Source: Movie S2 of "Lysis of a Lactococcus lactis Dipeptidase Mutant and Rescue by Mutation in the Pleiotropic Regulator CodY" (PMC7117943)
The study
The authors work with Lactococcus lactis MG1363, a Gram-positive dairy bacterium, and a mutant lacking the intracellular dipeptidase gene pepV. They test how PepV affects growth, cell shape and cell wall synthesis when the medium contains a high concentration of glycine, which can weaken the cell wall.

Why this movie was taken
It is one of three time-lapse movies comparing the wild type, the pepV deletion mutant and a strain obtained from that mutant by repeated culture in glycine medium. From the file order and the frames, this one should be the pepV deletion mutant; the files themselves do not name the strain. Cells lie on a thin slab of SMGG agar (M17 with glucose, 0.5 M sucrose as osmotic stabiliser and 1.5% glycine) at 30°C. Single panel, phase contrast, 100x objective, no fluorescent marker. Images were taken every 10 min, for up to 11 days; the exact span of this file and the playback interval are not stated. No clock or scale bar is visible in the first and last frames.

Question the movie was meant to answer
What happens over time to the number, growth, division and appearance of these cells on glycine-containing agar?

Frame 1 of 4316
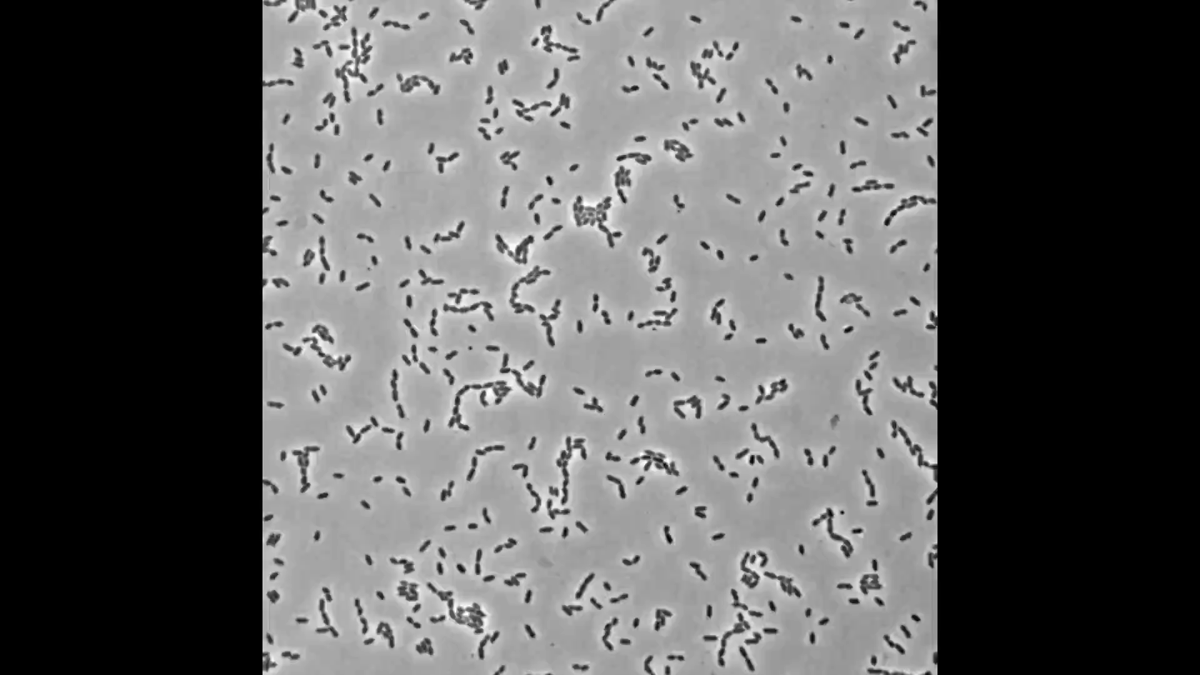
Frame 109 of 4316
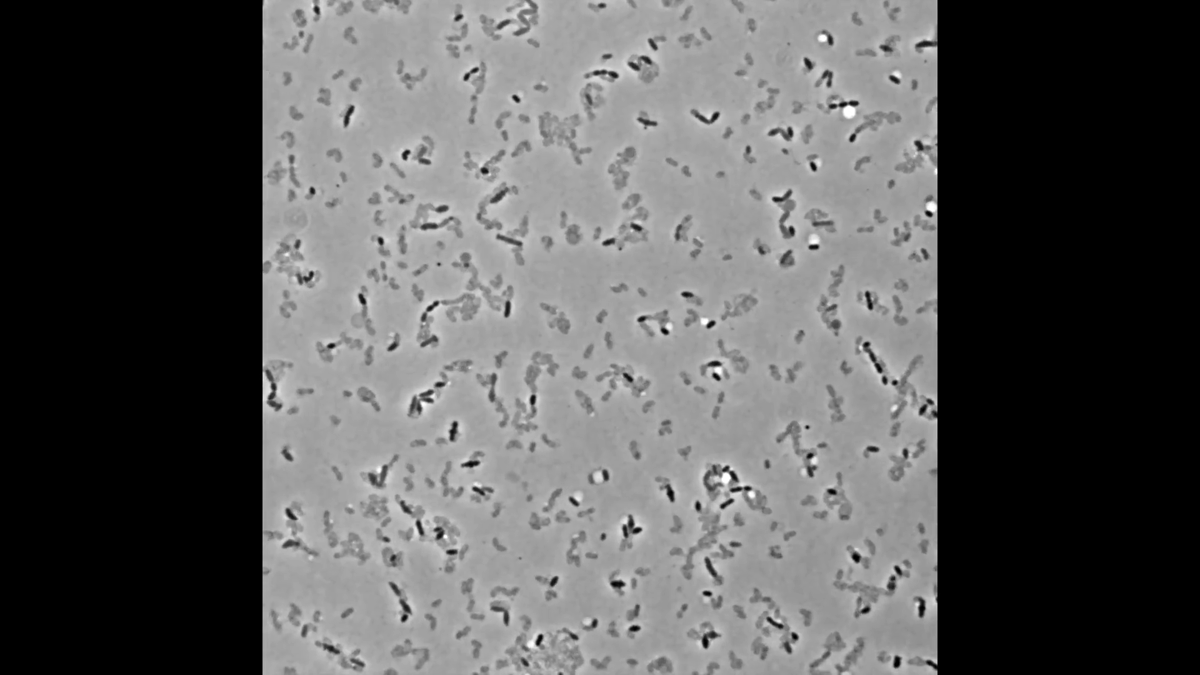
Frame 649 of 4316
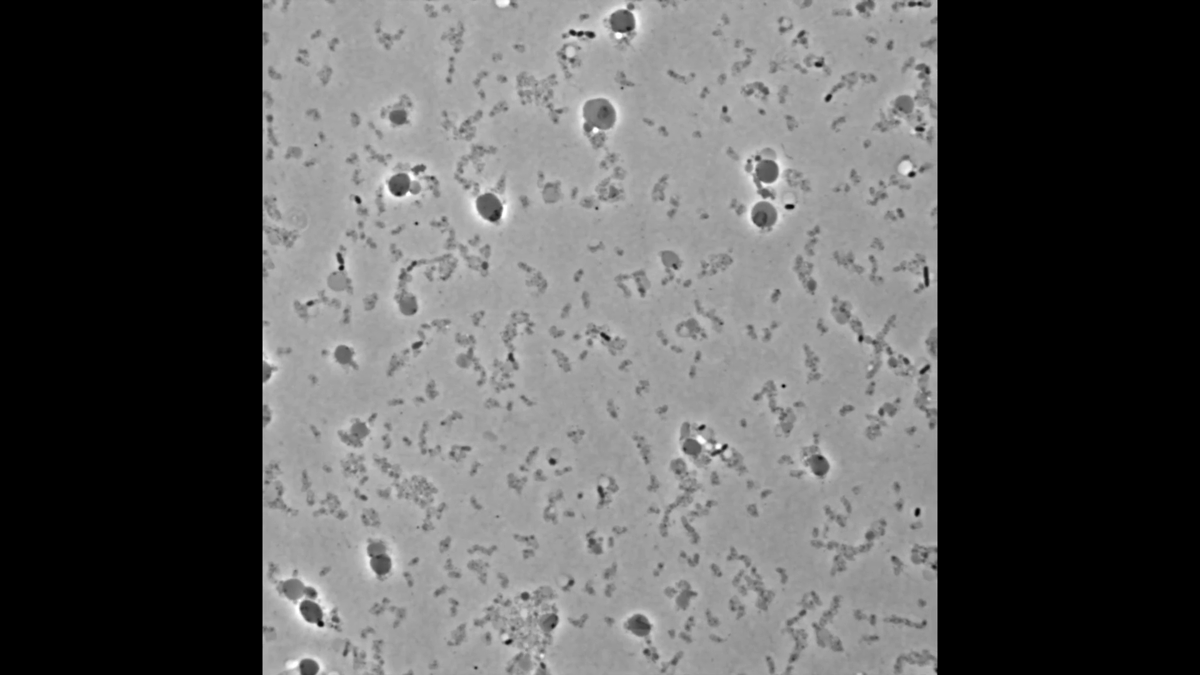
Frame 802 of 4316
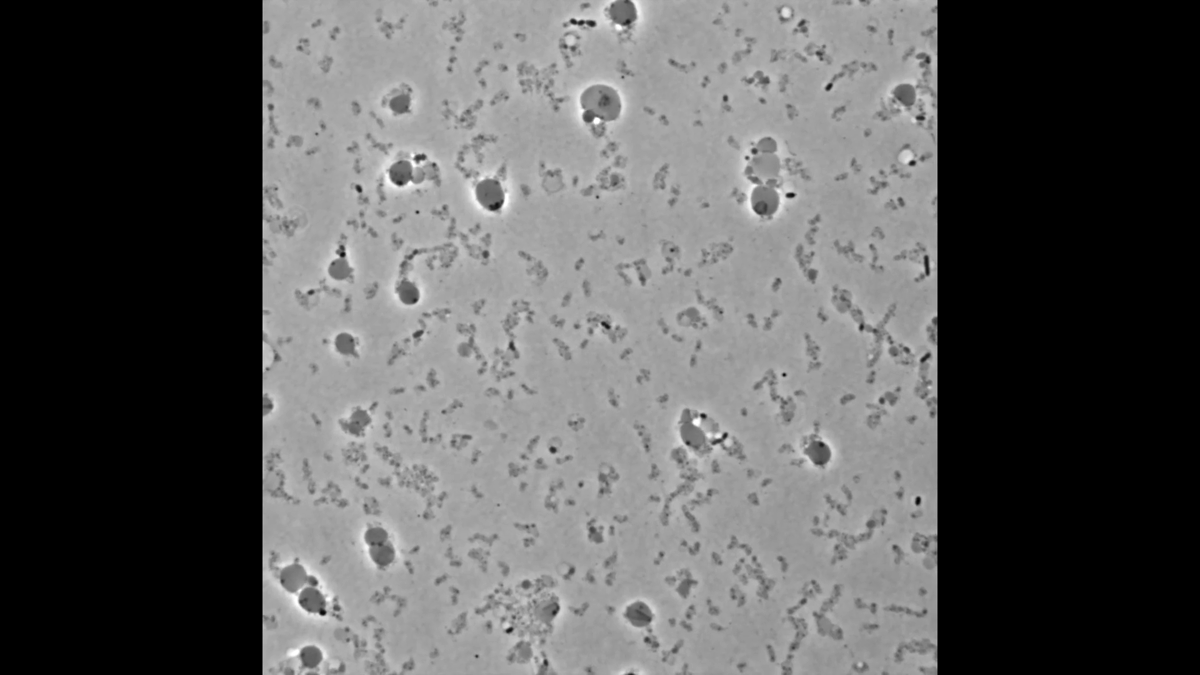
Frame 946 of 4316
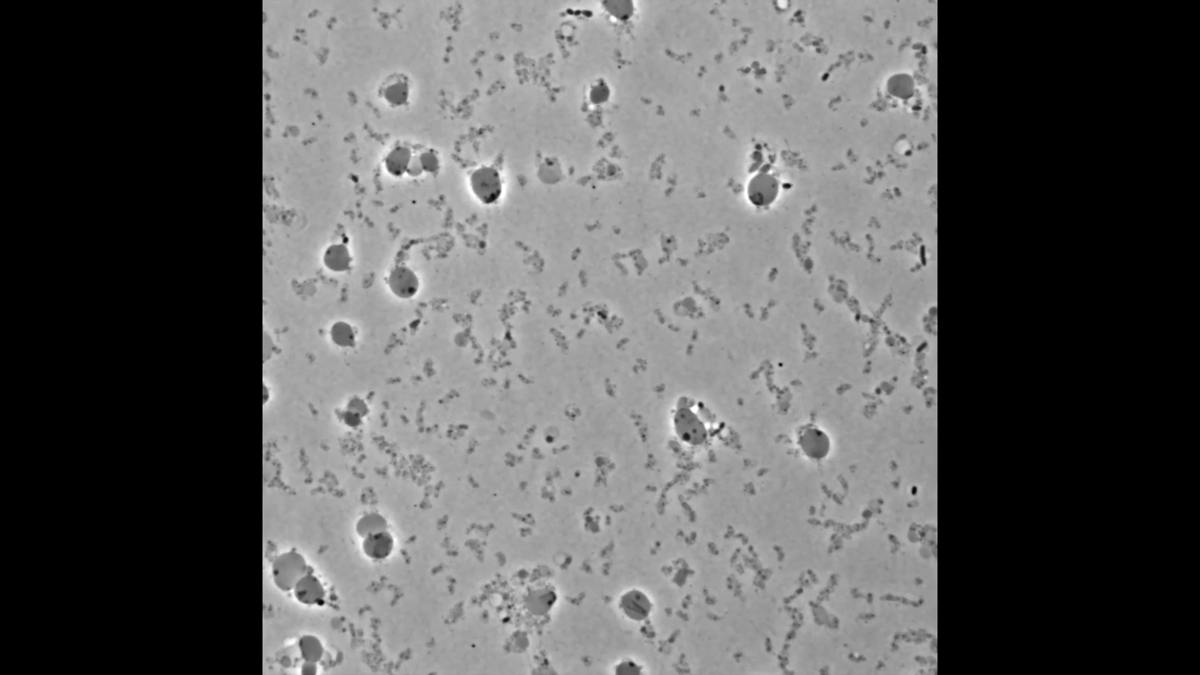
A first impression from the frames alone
Giant spheres appear to descend from the cells that stayed dark and rod-like during mass lysis. Seen: at 109-124, amid ghosts, several remaining dark cells look straight, blunt and longer than the starting ovoids. At the site of the longest one a pale round body is present at 247 and a dense sphere at 370. A similar order occurs in the neighbouring chain. Established: in other work L. lactis can elongate when septal synthesis is blocked while peripheral synthesis continues. Inference: glycine stress may impair septation in some cells, and elongation or delayed growth may let them survive the first lysis and later escape. A rod could also be a chain with unresolved septa.

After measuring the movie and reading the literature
Giant spheres come from rods and short cells
After most wall-weakened lactococci burst, giant spheres appeared where single cells had been: of 13 spheres traced back, six arose at a long rod, five at short or already round cells and two could not be read, and most long rods left no sphere.

The tests that matter most came out against a special role for rods or could not be run. Septal, membrane and viability labels do not exist for this movie. Among unbranched dark cells at frame 113, 3 of 18 long ones and 5 of 63 short ones later had a sphere at their site (P=0.37). A looser test gave 5 of 23 against 9 of 83 (P=0.18); median lengths differed weakly and depended on threshold. Length before lysis did not predict survival.

The sequence described is nevertheless real. After drift removal, the longest rod is seen to start as a short pale cell, so it did not stay dark throughout. It lengthens from 23 px at frame 57 to 35 px at frame 177 while its neighbours become ghosts, swells at mid-cell and both ends, releases a bleb between frames 201 and 209, and is replaced by a round body by 289-369. In the neighbouring chain a dark rod gives a round body at its end from about frame 201, with a pale interval near 249.

Of 13 spheres present at frame 761, six arose at a rod, five at a short, spindle-shaped or already round founder, and two are unclear (one unblinded reader). Several founders rounded up by frames 41-113. Dark objects lie near later spheres more often than chance (13% against 2%).

I think the spheres are mostly wall-deficient bodies from single cells, at about 60%. The wall loss, viability and septation block are inferred. The authors instead propose that membranous debris fuses after lysis. Early rounding of intact cells and the bulging of rod B argue against that as the only source, but 7 of 12 sites pass through a pale stage, which fits it, so I keep it at about 30%.

The source paper already shows a rod with mid-cell bulge and swollen ends (Fig 2B) and the bubbles and spheres (Fig 5C). Its legend gives 2 h per movie second. It says the other strains did not balloon, yet the movie matching MGΔpepV* shows filaments and large spheres late; the wild-type frames viewed show none.

Bulging and escape when wall precursors are blocked is known in other Gram-positive bacteria (PMC5847170). What remains new, within ten PMC searches, is one traced case in L. lactis under glycine. Blinded lineage tracing with septal and membrane labels would decide whether it is a route or a single event.

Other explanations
R1. Spheres come specifically from rod-like survivors (first reader): about 10%. For: 6 of 13 founders; weak, threshold-dependent length difference. Against: 5 of 13 founders not rods; 15 of 18 unbranched long rods gave no sphere (P=0.37); length before lysis does not predict survival.
R2. Membranous debris fuses after lysis (authors): about 30% as main source. For: always near lysing cells; pale stage at 7 of 12 sites; bubbles precede spheres at K, L, O. Against: C, E, F, G round up before or as they pale; B bulges before any bubble; 5 of 12 sites keep dark material.
R3. Rods are unresolved chains: about 30% for long objects generally, about 15% for B, which starts as one short cell and has a smooth outline to about 113. Not testable without a septal stain.
R4. Focus, drift or contrast artefact: under 5% for A and B; B lengthens and holds contrast while the field's darkest 1% fades from -124 to -69.
R5. Gas or liquid pockets: about 5% for dark spheres, likelier for bright bubbles.
R6. Septation block with continued peripheral synthesis makes the rods (compatible with the above): plausible, about 50%, untested.

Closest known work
Nearest: PMC5847170 (opened at passages): in osmoprotective medium, blocking wall precursor synthesis with fosfomycin or D-cycloserine gives continued expansion, bulging and L-form escape in Gram-positives. Same kind of event; species and inducer differ, and there growth was demonstrated. Left as new: the traced case in L. lactis with glycine.
PMC7117943 (source, opened): same movie; ballooning and elongated cells reported, origin given as membrane fusion, no lineage.
PMC9981463 (opened at passages): cytoplasm extrudes through wall lesions in Listeria and Enterococcus faecalis. Same bleb sequence; caused by phage endolysin.
PMC4244569 (opened at passages): precursor inhibition yields L-forms in S. aureus, C. glutamicum and E. coli. Not Lactococcus.
PMC5965867 (opened at passages): L. lactis filaments when septation is inhibited by methicillin. Bears on the rods; no giant spheres in the passages read.
PMC7590531, PMC7264237, PMC6946640 (not opened, abstracts only): E. faecalis protoplasts enlarge without dividing; resembles the later spheres.

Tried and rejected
Long rods as preferred founders: not supported (3 of 18 vs 5 of 63, P=0.37; 5 of 23 vs 9 of 83, P=0.18). Pre-lysis length as predictor of survival: none or slightly reversed. Unbroken dark continuity from cell to sphere: fails at 7 of 12 sites. 'Always stayed dark': rejected for B. Drift and focus as cause: rejected for A and B. File 2 as wild type from file order: rejected by comparison with Fig 5C. Ballooning only in this strain: contradicted by file 2. Site A lengths at 81-145 and from 209 include a touching neighbour and were not used. Not done: blinded second reading, tracing in file 2, septal, membrane or viability labels, literature outside PMC.

